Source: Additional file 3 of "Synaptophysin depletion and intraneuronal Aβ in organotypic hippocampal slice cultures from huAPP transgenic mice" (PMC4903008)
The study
The authors cut brain slices (350 µm, hippocampus with surrounding cortex) from 6 to 9 day old mouse pups and keep them alive on membranes for weeks. They use TgCRND8 mice, which overexpress human APP with the Swedish and Indiana familial Alzheimer's mutations, to develop a culture model of early amyloid-β pathology.

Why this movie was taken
It is a demonstration of live imaging in the slice system, not a quantified comparison. The slice is from a cross of TgCRND8 with mice carrying mito-CFP (called MitoP in the caption; the methods name Thy1-mitoCFP), so mitochondria in neurons are labelled with CFP, shown in cyan. Single panel, one colour, no control alongside. One frame per second, 180 frames, so about 3 min. No clock or scale bar is visible. The caption does not give the hippocampal region, culture age or microscope.

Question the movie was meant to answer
Can individual labelled mitochondria be followed in neuronal processes in a living slice, and how do they behave over time?

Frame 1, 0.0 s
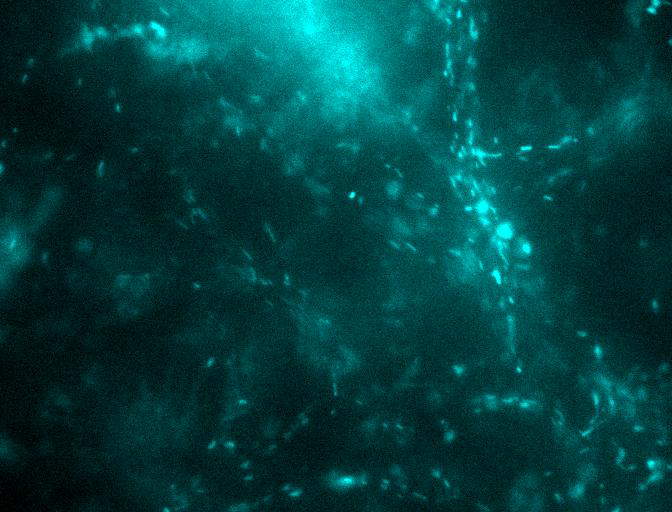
This slice holds living neurons in which CFP marks only the mitochondria, so each process has to be inferred from the organelles lined up inside it. Mitochondria supply ATP and buffer calcium far from the soma. In other neurons, kinesin and dynein carry them along microtubules through Miro/TRAK adaptors, typically at tenths of a micrometre to about one micrometre per second, while most sit docked at any moment. Imaging at one frame per second should catch such runs. These neurons also overexpress mutant APP, and amyloid-β has been reported to impair mitochondrial transport elsewhere, but without a control this movie cannot assign any behaviour to it.

At the start, a thick process, probably a dendrite, carries densely packed mitochondria, partly in two parallel files. A thinner branch leaves it, holding elongated mitochondria end to end with gaps between them. Further along the thick process sit several large, round, bright bodies, possibly clustered or swollen mitochondria, or organelles packed into varicosities. Short, isolated rods and dots through the surrounding neuropil probably lie in thin axons or fine dendrites, and the broad glow is probably an out-of-focus soma. Most in-focus mitochondria are discrete short rods rather than a fused network, so individuals can be resolved; which of them move, a single frame cannot say.

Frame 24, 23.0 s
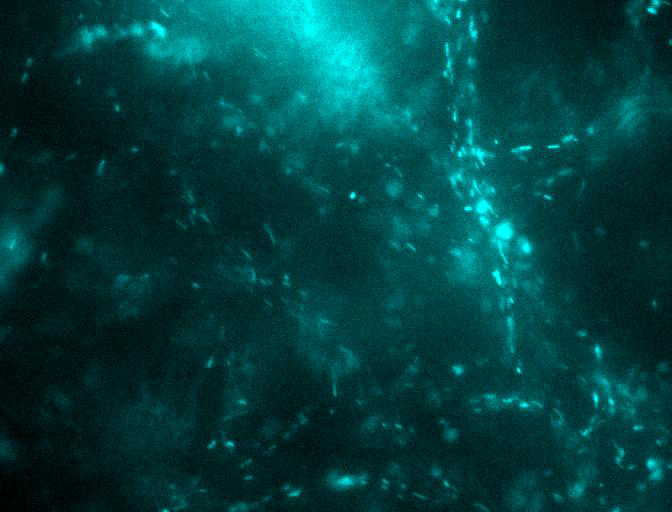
Over these 23 s most mitochondria stay docked while motors carry a few, so single organelles can be followed in this living tissue. The clearest traveller is in the neuropil beyond the thick process. It overlaps one bright spot at first, is a separate slender rod by 3 to 4 s, and has left the field by about 12 s. A dimmer mitochondrion remains at the starting point, so the mover either passed a docked neighbour or split from it. Its directed run of about a body length every two seconds fits microtubule transport in a thin, unlabelled process, probably an axon; kinesin or dynein cannot be told apart without knowing where the soma lies.

In the side branch, a mitochondrion leaves the junction at about 12 s and abuts the next rod by 16 to 20 s; fusion is unproven. Nearby, a dimmer mitochondrion emerges from beside the thick process by about 8 s, lingers, then runs outward and by 23 s is reaching a bright docked mitochondrion beside the branch. The large round bodies neither move nor visibly change size, as expected for anchored or trapped mitochondria.

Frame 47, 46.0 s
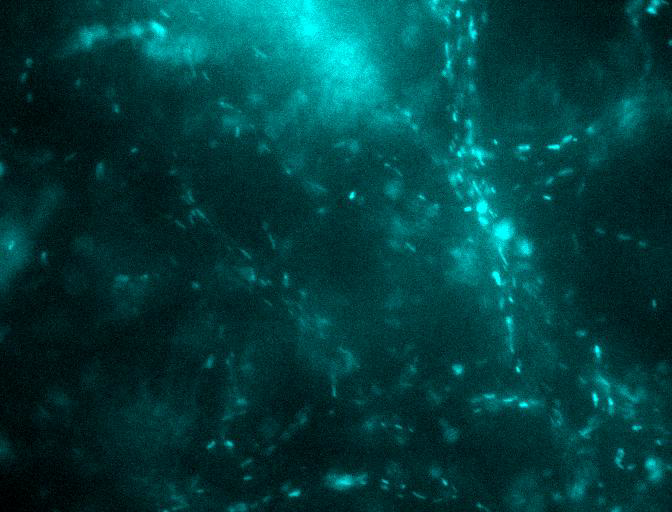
Most mitochondria remain docked, but motors carry two others toward each other along what is probably one thin axon or dendrite, marked in the dark neuropil by two dim, stationary mitochondria. One mover, small and dim, sets off at about 33 s from the bright docked mitochondrion beside the side branch, heads away from the thick process and passes the inner resident at 41 to 43 s. The other, a longer rod, enters at the edge of the field by about 35 s, heads toward the thick process and clears the outer resident at about 43 s. At 46 s they overlap in the gap between the residents. Because each came from beyond a resident that is still there, passing explains this better than fission. In axons, where microtubules point plus-end out, opposite runs imply kinesin for one and dynein for the other; the mixed polarity of dendrites removes that inference (PMC10296243). Two overlapping processes could look alike.

In the side branch, the mitochondrion that had abutted the first rod emerges on its far side at 28 to 29 s and reaches the next rod by 30 s, so the first rod's shortening reflects a departing neighbour. The large round bodies stay put, consistent with anchoring.

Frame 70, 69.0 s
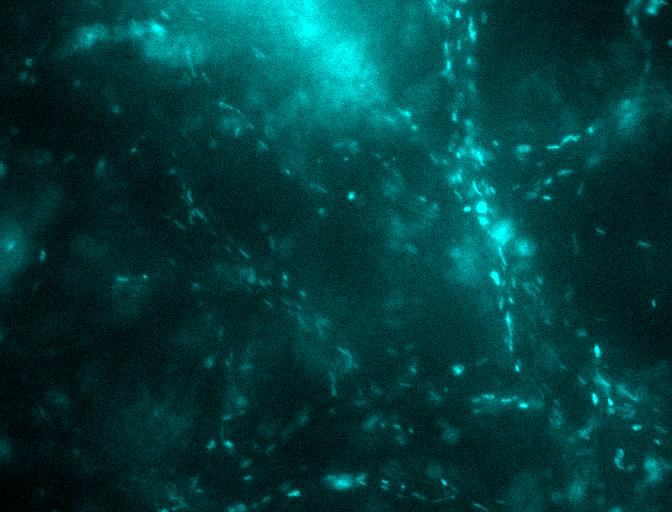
After the two mitochondria meet, motors carry the longer one on toward the thick process past two more docked ones. It overlaps the inner of the two stationary mitochondria at 50 to 51 s, is clear by 54 s, covers the open stretch at roughly a body length every two to three seconds, and merges with the bright docked mitochondrion at about 60 to 62 s. By 66 s it lies on the far side, where it slows and stops beside the short row. Each resident is still in place afterwards, which strengthens the idea of tethered residents beside a usable microtubule track. The slowing could reflect crowding, loss of motor drive or a tug-of-war; brief fusion, or an exchange with a resident, cannot be excluded while signals overlap.

The dimmer mitochondrion bound the other way pauses in the gap until about 55 s, creeps outward and reaches the outer resident by about 61 s, whose profile then looks longer. In the side branch, one mitochondrion moves outward again at 48 to 52 s, from the second rod onto the third, which lengthens. Transport there is therefore stop-and-go, with halts at docked neighbours. The large round bodies show no transport, though two soften as focus drifts, so most of the population remains anchored.

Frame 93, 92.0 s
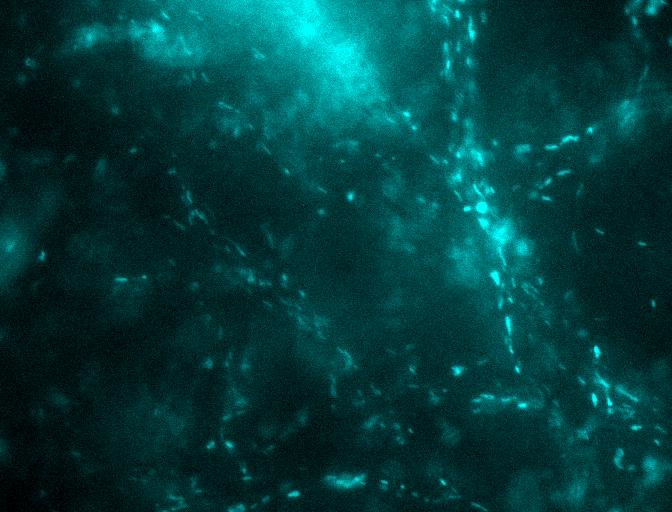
Most mitochondria stay anchored, while the dim traveller heading away from the thick process resumes its run. It had overlapped the outer resident since about 61 s; at 76 s it stretches beyond it, at 77 s it is a separate rod on the outer side, and by about 83 s it has reached the edge of the field. The resident holds its place, so this is an outward pass followed by departure, although an exchange during the overlap cannot be excluded. Its counterpart, which ran toward the thick process, stays parked beside the short row throughout, so transport in this process alternates runs with long halts.

Elsewhere in the neuropil a mitochondrion that had crossed an open stretch slows and settles against a docked cluster by about 85 to 88 s. Beside the diffuse glow of the probable soma, a slender rod begins to slide away from its docked neighbours at about 84 s.

In the side branch, two abutting mitochondria are separated by a slightly clearer gap by 92 s, probably from a small displacement or shortening, though fission or a depth change is possible. The large round bodies remain in place, still consistent with anchoring or trapping.

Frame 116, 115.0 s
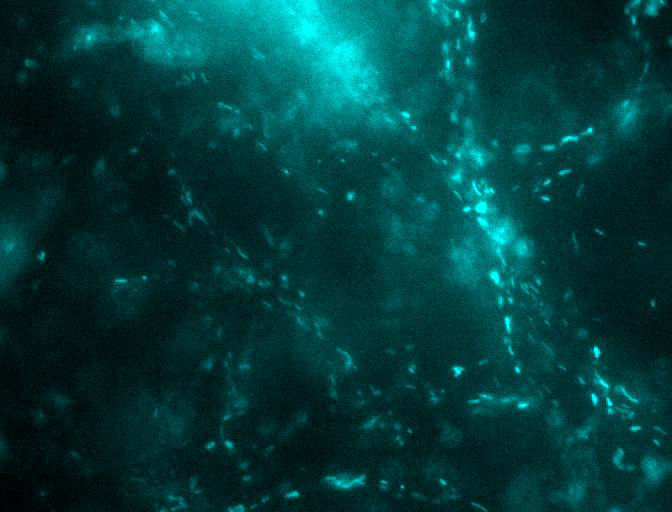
Nearly all mitochondria remain docked, while the one parked beside the short row since about 67 s probably resumes its run toward the thick process. At 99 to 100 s its signal leaves the inner end of the row, spreads past a small, dim docked mitochondrion at about 103 to 105 s, and by about 109 s is lost among the crowded signals of the thick process. It covers a body length about every three seconds and does not stop on the way; the dim body that remains is the resident, present before and after. A halt of half a minute followed by renewed travel in the same direction fits reversible arrest, as calcium-sensitive Miro or syntaphilin can cause in other neurons, rather than permanent anchoring. The mover is blurred, so it may run partly in depth, and whether it enters the thick process or crosses over it is unclear.

Beside the probable soma, a slender mitochondrion creeps away from the glow and reaches a docked rod at about 104 to 112 s. In the side branch the inner gap persists, while from about 100 s a dim bridge extends between the third mitochondrion and the bright one beyond it, by elongation, arrival or a focus change. The large round bodies do not run.

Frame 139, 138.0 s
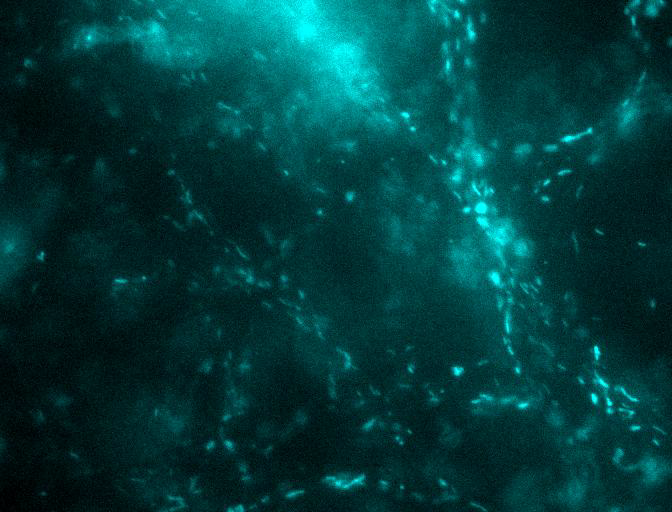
Most mitochondria remain anchored, but several docked ones now leave or rearrange, so the anchored state is reversible within minutes. Between the probable soma and the thick process, a dim mitochondrion that had held still leaves its place at about 112 to 116 s, moves in steps and reaches the edge of a neighbouring cluster by 135 s. Beyond the glow, a slender mitochondrion that had stopped alongside a docked rod emerges on its far side at about 130 s and is leaving the field by 138 s, while the rod stays. In the far neuropil, a curved mitochondrion sends a dim extension toward its neighbour from about 128 s, reaching past it by 138 s; this may be a second organelle pulling away, or the mitochondrion stretching.

In the outer side branch, the dim bridge between two mitochondria brightens until they form one nearly continuous rod by 138 s. Probably a third organelle or an elongating one fills the gap; the frames show neither fusion nor a shared matrix. Near the lower end of the thick process, a compact mitochondrion gives way from about 124 s to a longer, thinner profile reaching back toward the large round bodies, by arrival, elongation or a tilt into focus. The large round bodies still do not travel.

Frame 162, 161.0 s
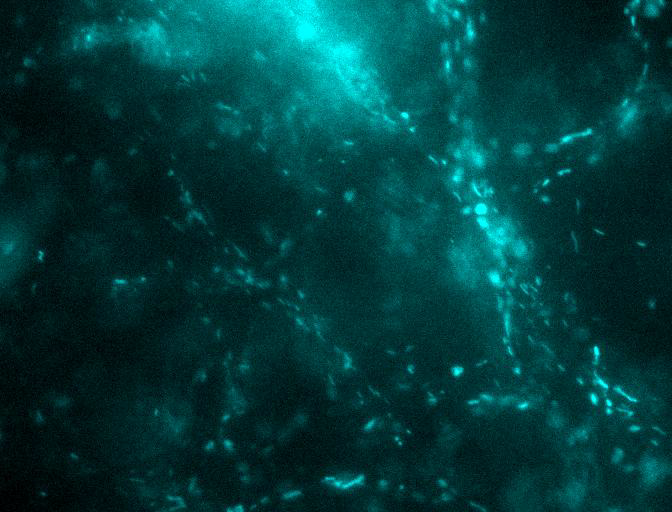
Most mitochondria stay docked, but motors are probably carrying one dim rod slowly along an otherwise unlabelled thin process. This rod, beyond the short row beside the side branch, barely moves until about 146 s. It then advances in small steps toward a docked, curved mitochondrion, covering roughly its own length by 161 s without reaching it. Its neighbours hold still, so tissue drift cannot explain the movement. Its pace is much slower than the body length every two to three seconds of earlier travellers, which could reflect brief pauses, opposing kinesin and dynein, or partial tethering; part of the path may also run in depth.

In the outer side branch, a brighter stretch shifts along the nearly continuous rod and reaches its far end by about 156 to 161 s, so an organelle is probably sliding outward along docked neighbours. In the far neuropil, the dim extension from the curved mitochondrion runs on past its neighbour and out of the field by about 150 s, leaving a shorter organelle with a clear gap; departure of an overlapping mitochondrion and fission remain possible.

Where a process meets the glow of the probable soma, a slender mitochondrion becomes distinct by about 150 s and may simply have come into focus. The large round bodies show no transport.

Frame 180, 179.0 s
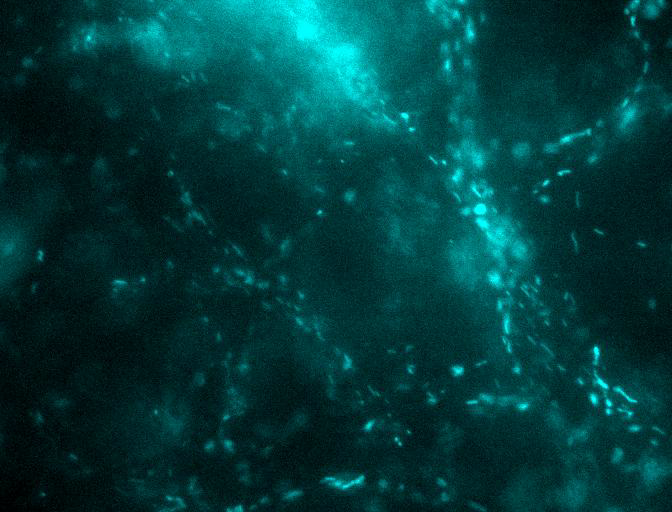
Mitochondria remain mostly docked to the end, and the slow mover has stalled: the dim rod beyond the short row holds its place after 161 s, still short of the docked, curved mitochondrion. A stop without a visible obstacle fits motor disengagement, tethering or balanced opposing motors, which this label cannot separate.

In the outer side branch, a mitochondrion probably moves on outward. Signal gathered at the far end of the nearly continuous rod stretches beyond it at 175 to 177 s, and at 179 s a faint body lies clear of that end, which has dimmed. The rod behind it stays continuous, so this looks like one more outward step from a halting site; a split at the tip is possible. Near the lower end of the thick process, the long, thin profile shortens and stands apart from the body above it, probably through a small shape or position change, or a focus shift.

The large round bodies never ran in three minutes, consistent with anchoring or trapping; two have blurred and look shifted by less than their own width as focus changed. Individual mitochondria can thus be followed here: most are stationary, a few run, pause or pass neighbours. Without a control, none of this can be attributed to mutant APP.

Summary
Neurons position mitochondria where ATP and calcium buffering are needed, anchoring most and carrying a few along microtubules. Here most CFP-labelled mitochondria stayed docked for three minutes in a thick, probably dendritic process, its side branch and thin processes in the neuropil. Traffic ran both ways. In the clearest thin process, a rod entered the field by 35 s and headed toward the thick process, met a dimmer mitochondrion going the other way at about 46 s, passed three residents, stopped beside a short row from about 67 to 99 s, then probably ran on to the thick process by 109 s. The dimmer one, which had left the thick process by 8 s, halted at residents on its way and reached the edge of the field by 83 s. In the side branch, mitochondria stepped outward from one docked neighbour to the next at 12–20, 28–30 and 48–52 s, and one probably left the outer end at 175–179 s. Other organelles ran or departed elsewhere.

Focus also drifted. Between 0 and 179 s the upper thick process and its junction blurred while chains beside its lower end and in the far neuropil sharpened. Elongations, new gaps and appearances without a visible approach are therefore less certain than the runs.

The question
Partly answered, with a clear yes for sharply focused mitochondria in sparse neuropil. The opposite runs from 33 to 62 s show it best, because both movers can be followed past residents that stay recognisable through 179 s. Behaviour was mostly stationary, with directed runs at about a body length every two to three seconds, long halts, passing and resumed travel.

Tracking is weaker in the crowded thick process, where neighbours overlap, and wherever focus drift changes an organelle's outline. Fusion, fission, true speed and direction relative to the soma remain unresolved. Without a control or counts, the movie cannot show an effect of mutant APP.

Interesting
1. Two mitochondria crossed in opposite directions and both passed residents that stayed in place. Anchoring may leave parallel microtubules free. In an axon, opposite runs would mean kinesin and dynein at work side by side; in a dendrite, mixed microtubule polarity would allow either motor both ways (PMC10296243). Passing is fairly certain, a shared process less so. An axon label, with syntaphilin removed, would test this.

2. Large round bodies in the thick process showed no transport. They could be swollen mitochondria, clusters or packed varicosities. Their identity is uncertain: some blurred by 92 s, while one stayed sharp to 179 s, so constant size cannot be claimed for all. Correlative electron microscopy and a membrane-potential dye would separate these, and non-transgenic slices would test any link to APP.

3. Mitochondria in the upper thick process form two parallel files, clearest at 0 and 46 s. They may line the edges of one dendrite, near peripheral microtubules or synaptic inputs, or occupy two adjacent processes. The pattern is clear, the cause a guess. Z-stacks with a dendrite fill and synaptic markers would decide.

